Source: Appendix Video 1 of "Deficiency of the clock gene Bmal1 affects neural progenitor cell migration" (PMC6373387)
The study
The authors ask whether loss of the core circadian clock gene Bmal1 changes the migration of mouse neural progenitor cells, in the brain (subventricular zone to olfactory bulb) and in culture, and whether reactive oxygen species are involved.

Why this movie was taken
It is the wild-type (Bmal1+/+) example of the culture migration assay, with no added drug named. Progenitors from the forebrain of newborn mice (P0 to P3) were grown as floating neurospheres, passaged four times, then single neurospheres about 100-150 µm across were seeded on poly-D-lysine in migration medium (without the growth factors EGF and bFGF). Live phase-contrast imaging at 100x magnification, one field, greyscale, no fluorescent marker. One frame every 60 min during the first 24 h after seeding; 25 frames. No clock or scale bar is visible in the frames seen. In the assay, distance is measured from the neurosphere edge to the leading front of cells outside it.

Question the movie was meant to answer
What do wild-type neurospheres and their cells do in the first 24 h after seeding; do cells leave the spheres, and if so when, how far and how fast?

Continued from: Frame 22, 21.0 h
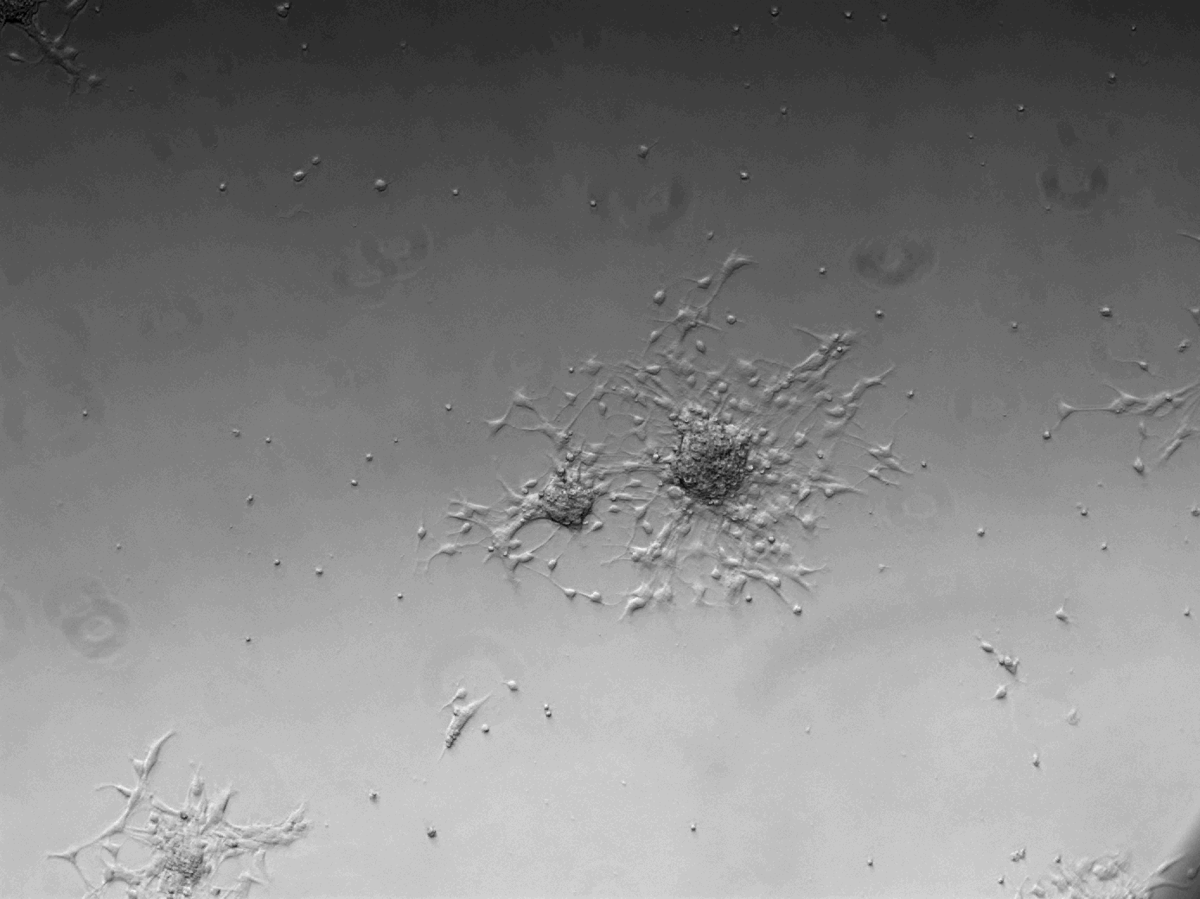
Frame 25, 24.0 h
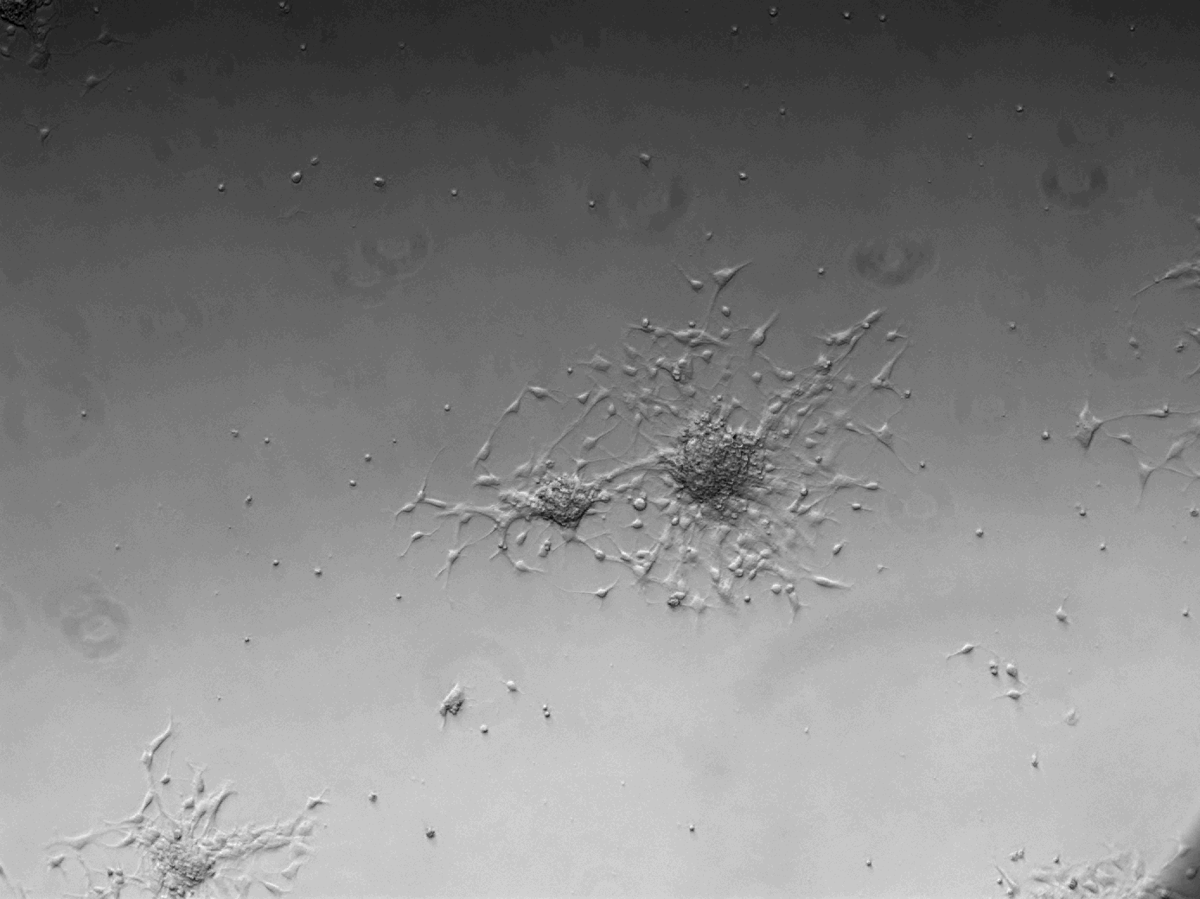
The progenitors now rearrange more than they advance around most of the large sphere. Most leaders gain little net ground, ending roughly one and a half to one and three quarter core diameters from its edge, while the core loosens at its rim but does not shrink. On the side away from the smaller neighbour, however, strands still gain about a third of a core diameter, and their tips lie more than two diameters out. Continued crawling with turns and reversals would explain the uneven front: one leader pushes past it by 23 h, rounds, and is no longer beyond it at 24 h. It either pulled back or lost its grip; a dark granular body now sits at the front nearby, so it may instead have been dying.

Chains prove temporary. The long branched chain breaks up, leaving a leader with a thin trailing process, and the lower chain from the smaller sphere separates, leaving a free cell by 24 h. Along the gap between the paired spheres, however, a thicker strand joins the two cores, perhaps under tension. The smaller sphere's outer fringe still extends, so the slowdown is local.

The small clump contracts by 22 h and stays compact, while the lone knot finishes separating into single spindle-shaped cells. Wild-type exit is thus delayed, then fastest from about 9 to 12 h, then slower and less directed; these frames cannot test any role of Bmal1 or reactive oxygen species.

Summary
Wild-type progenitors leave a neurosphere when grip on the poly-D-lysine outweighs adhesion to neighbours. Without EGF and bFGF, which normally favour proliferation, cells put out processes and then move their somas forward, probably by actin protrusion and myosin contraction (neither labelled).

From 0 to 5 h the spheres stayed compact. They extended short processes, and some cells that bulged or stood clear were taken back, so exit was reversible. From 6 to 9 h the first somas stayed outside, some on shared stalks. The isolated sphere drifted, then flattened abruptly between 9 and 10 h. The large sphere formed a corona from 10 to 12 h, while its smaller neighbour spread lastingly only from about 17 h, after a brief attempt at 15 h.

From 15 to 21 h the corona loosened into spindle-shaped and branched cells, strands and chains, and one leader from another sphere broke into granular blebs at 20 h, probably dying. By 24 h several chains had broken and many leaders turned or retracted, so rearrangement outweighed advance around most of the large sphere, though strands on the side away from its neighbour still gained ground.

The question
Cells do leave wild-type spheres. Early tentative exits were reversed (3 to 6 h), the first lasting ones came at 6 to 9 h, and mass exit began at 10 to 12 h. The large sphere's typical front lay about three quarters of a starting diameter from its edge at 12 h, about one at 15 h and roughly 1.7 at 24 h, with leaders beyond two diameters on one side. If it began near 150 µm, that is roughly 120, 160 and 255 µm, with leaders above 300 µm. The front gained about 30 µm per hour at the fastest (10 to 12 h), about 17 from 12 to 15 h, and about 10 on average afterwards.

The movie answers whether and when clearly, but how far and how fast only partly: it lacks a scale bar, cores shift, coronas meet, and the isolated sphere is cut by the field edge. It cannot test Bmal1 or reactive oxygen species.

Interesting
1. The large core hardly shrank from 12 to 24 h while surrounded by many departed cells. Division may replace them, although human neurospheres arrest in G1 after growth-factor withdrawal [PMC2717141]; or the remaining ball may flatten and loosen, which keeps its outline wide. The observation is fairly secure, the cause unknown. EdU labelling, mitotic block and confocal volume measurements would separate these.

2. Anchorage may trigger exit. The isolated sphere drifted, slowed and became angular at 9 h, then spread within an hour, whereas the delayed smaller sphere of the pair shared the same medium. Moderately sure for one sphere. Varying coating density or blocking integrins or myosin II, with traction measurements, would test it.

3. A cell strand joined the paired spheres from 18 h and thickened by 24 h, yet the cores did not approach; they ended slightly farther apart. It may therefore serve more as a migration path than a contracting cable, weakening my earlier tension reading. Low confidence. Laser cutting would reveal recoil, and differently labelled spheres would show whether cells cross and whether neighbours attract.

